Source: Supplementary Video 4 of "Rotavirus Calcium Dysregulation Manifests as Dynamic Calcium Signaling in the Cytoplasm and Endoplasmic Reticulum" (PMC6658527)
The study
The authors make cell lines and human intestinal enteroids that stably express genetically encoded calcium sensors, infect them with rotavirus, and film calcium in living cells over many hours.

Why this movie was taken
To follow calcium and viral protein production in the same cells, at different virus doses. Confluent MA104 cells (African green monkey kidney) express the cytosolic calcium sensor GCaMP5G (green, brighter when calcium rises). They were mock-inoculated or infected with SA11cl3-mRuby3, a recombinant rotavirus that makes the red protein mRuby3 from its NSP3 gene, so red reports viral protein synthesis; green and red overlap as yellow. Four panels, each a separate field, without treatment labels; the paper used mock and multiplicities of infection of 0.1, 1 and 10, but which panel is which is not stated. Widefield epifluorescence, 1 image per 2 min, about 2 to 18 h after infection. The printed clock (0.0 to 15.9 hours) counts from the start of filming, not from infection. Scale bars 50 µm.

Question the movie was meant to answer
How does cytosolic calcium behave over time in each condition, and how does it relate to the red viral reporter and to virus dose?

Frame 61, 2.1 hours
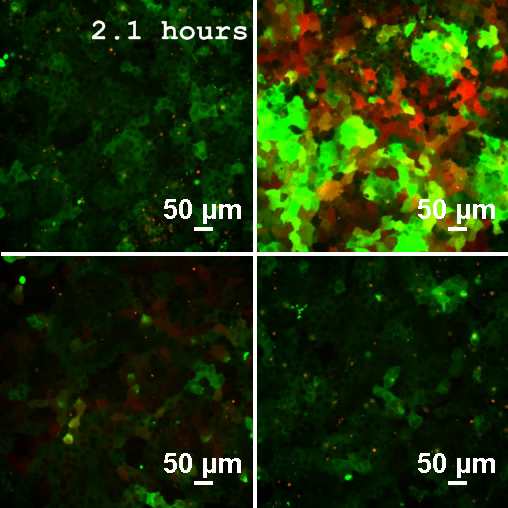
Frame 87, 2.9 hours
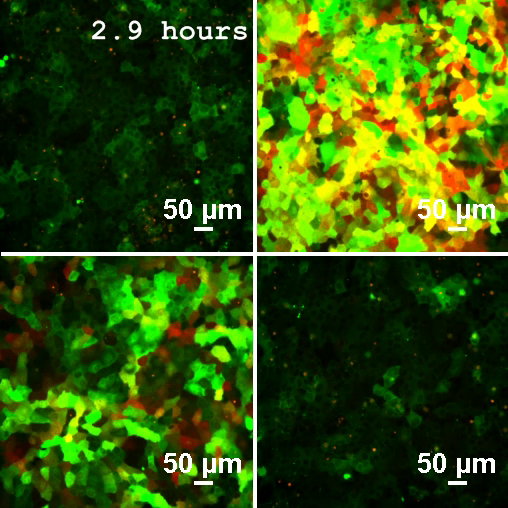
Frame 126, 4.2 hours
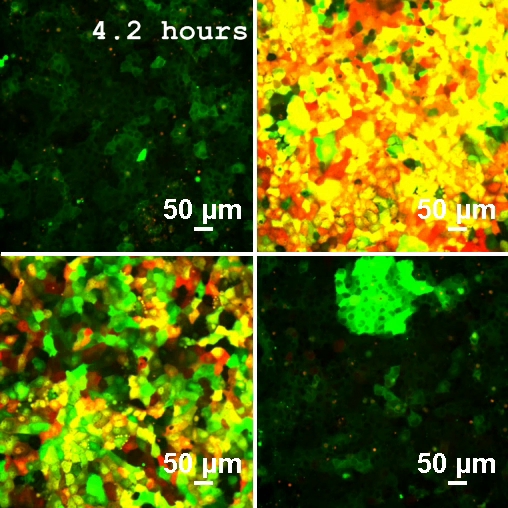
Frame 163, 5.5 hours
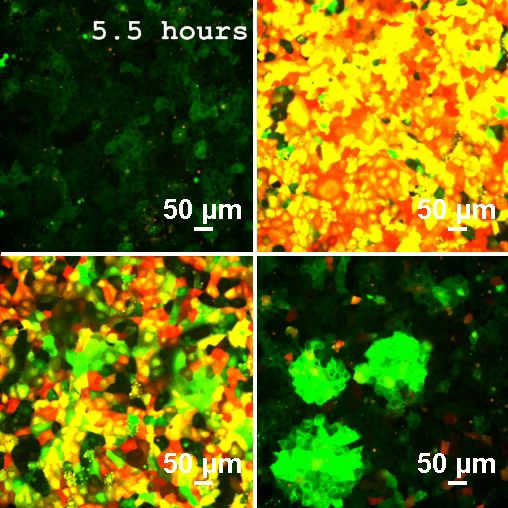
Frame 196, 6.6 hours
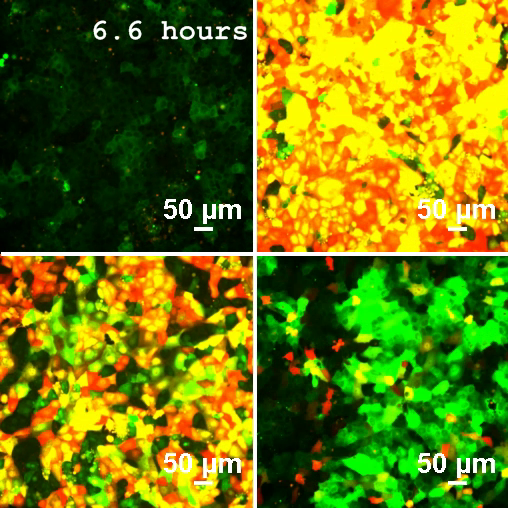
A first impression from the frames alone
A repeating wave site changes from a filled disc to a ring with a dim centre. Frames: at 4.2 h the patch is almost filled. At 4.6 h and especially 5.0 h, mRuby3-negative cells near the two sources are dimmer than those at the rim, while the sources stay bright. Inference: either the images catch an expanding wave whose centre has already recovered, or the nearest neighbours have become refractory after repeated stimulation, for example by P2Y receptor desensitisation or store depletion. The second would mean infected cells partly silence their closest neighbours, and would favour released messenger over simple steady calcium leakage.

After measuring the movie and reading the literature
Ring-shaped calcium patches probably show passing waves
Around the first two virus-infected cells in one field, 5 of 16 large calcium patches look like rings with a dim centre, rings and filled discs alternate, and most likely the rings are spreading waves caught late, though no wave was followed in time and a brief tiring of the nearest neighbours is not excluded.

The test that would settle this, a wave followed at 1-5 s per image, could not be run: the fast movie shows no large disc wave in the bursts viewed. What follows is indirect.

In the low-dose-looking panel, two faint mRuby3-positive cells set off bursts of calcium in reporter-negative neighbours. The first reader's filled patch at frame 126 and rings at 137 and 150 are real: close neighbours rose 198 against 89 in the rim, then 68 against 81 and 82 against 135.

There is no lasting switch. Of 16 big events, 5 are hollow (137, 144, 150, 154, 156), with filled events between them and after them; the ratio has no trend with time overall (rho 0.07). There is a decline among the 10 events with brighter rims up to 156 (rho -0.85), then recovery to 2.4-3.0.

A patch can vanish within one 2 min interval, and transients in the fast, high-dose movie last about 11 s, so each frame is probably a snapshot of a separate wave. Larger patches are hollower (rho -0.50, 142 patches), while recency of firing does not predict hollowness. Ring centres stay above rest in 5 of 5 rings, like a decaying tail. In 2 of 5 rings the left infected cell had itself dimmed; in 3 of 5 it was bright, and the right one was bright in all 5. The size trend also appears, weaker, in Videos 5 and 8.

One count speaks against size and phase alone: among large patches, 5 of 16 at this site are hollow but 0 of 24 elsewhere in the panel. Having two sources could cause this, and so could local tiring. In 2 of 5 rings the dim pixels had largely fired 4-6 min earlier and did not fire in the next 6 min. In the other 3, at most a quarter had fired in the 6 min before, and half or more fired within the next 6 min. The largest inner response fell from 208 to 150, 164 and 110, then recovered. Lasting silencing is therefore contradicted, since 99% of the inner pixels bright at 165 were bright again at 166; brief, partial tiring is not.

The source paper's Fig. 3 and text count spikes per cell and dose and, in the parts read, do not describe wave shape. PMC10790754 already shows waves from infected cells to neighbours, needing P2Y1 and IP3R. The simplest reading is that known wave, under-sampled (about 65%). The ring does not by itself tell a released messenger from leakage; desensitisation and store depletion are untested.

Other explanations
1. Lasting refractory neighbours: about 3%. Against: inner zone fills again at 145, 147, 165, 166 (mean 105, 161, 140, 158); 595 inner pixels were above 120 at 165 and 99% were above 100 at 166.
2. Brief or partial loss of response of near neighbours, with or without a travelling wave: about 20%. For: 5 of 16 versus 0 of 24 large patches hollow; in 2 of 5 rings (137, 150) 47-67% and 56-91% of the dim pixels had exceeded 100 two and three frames before, and none did in the next three frames; largest inner rise per window 208, 150, 164, 110, then 191, 208; carry-over of bright inner pixels to the next frame is low after 145, 154, 156 (0.38, 0.33, 0.31). Against: in 3 of 5 rings (144, 154, 156) at most 25% had fired in the three frames before, and 50-82% or so exceeded 100 in at least one of the next three (0.82, 0.54, 0.50); carry-over is 0.65-0.85 at 131, 134, 144, 147; elsewhere, more earlier firing goes with fuller patches (rho +0.23, p=0.01). Desensitisation and store depletion were not tested separately.
3. Two sources with separate territories giving irregular joint patches: about 10%. For: rings concentrate at this two-source site; small discs 132 and 135 occur with only the right source bright.
4. Saturation, focus, drift: about 2%.

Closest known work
PMC10790754 (opened by keyword), the nearest: MA104 GCaMP6s and SA11-mRuby; waves start at infected cells and spread to uninfected neighbours, need IP3R and P2Y1, and infected cells also signal without a wave. Same events; no ring shape or refractory neighbours in the passages read.
PMC11740935 (opened by keyword): ADP released in pulses, waves counted at 1 image per min; nothing on refractoriness in the passages shown.
PMC7891116 (opened by keyword): commentary on the 2020 Science paper on ADP/P2Y1 waves; the primary paper could not be opened.
PMC2955562 (abstract only): repeated ATP lowers calcium responses in U87 cells.
Left as new: only an unproven possibility that near neighbours tire briefly at one site.

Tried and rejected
A lasting disc-to-ring switch (rho 0.07 over 16 events). Recency of firing as predictor of hollowness. Left-source brightness as a clock of wave phase: p=0.15 in 126-146, and fails later. Video 3 as a direct test of the wave front. Video 7 for store depletion in neighbours: few, mostly scattered cells. A first multi-movie run gave no output, repeated in a check. Distances in a check used a misplaced centre, corrected in a check. Inner-zone correlation with the previous frame: none (rho -0.12, p=0.54; relative to rim +0.26, p=0.17). In the first report, size was given too much weight and the 5 of 16 versus 0 of 24 count was left out. Scale about 2.5 µm per pixel.

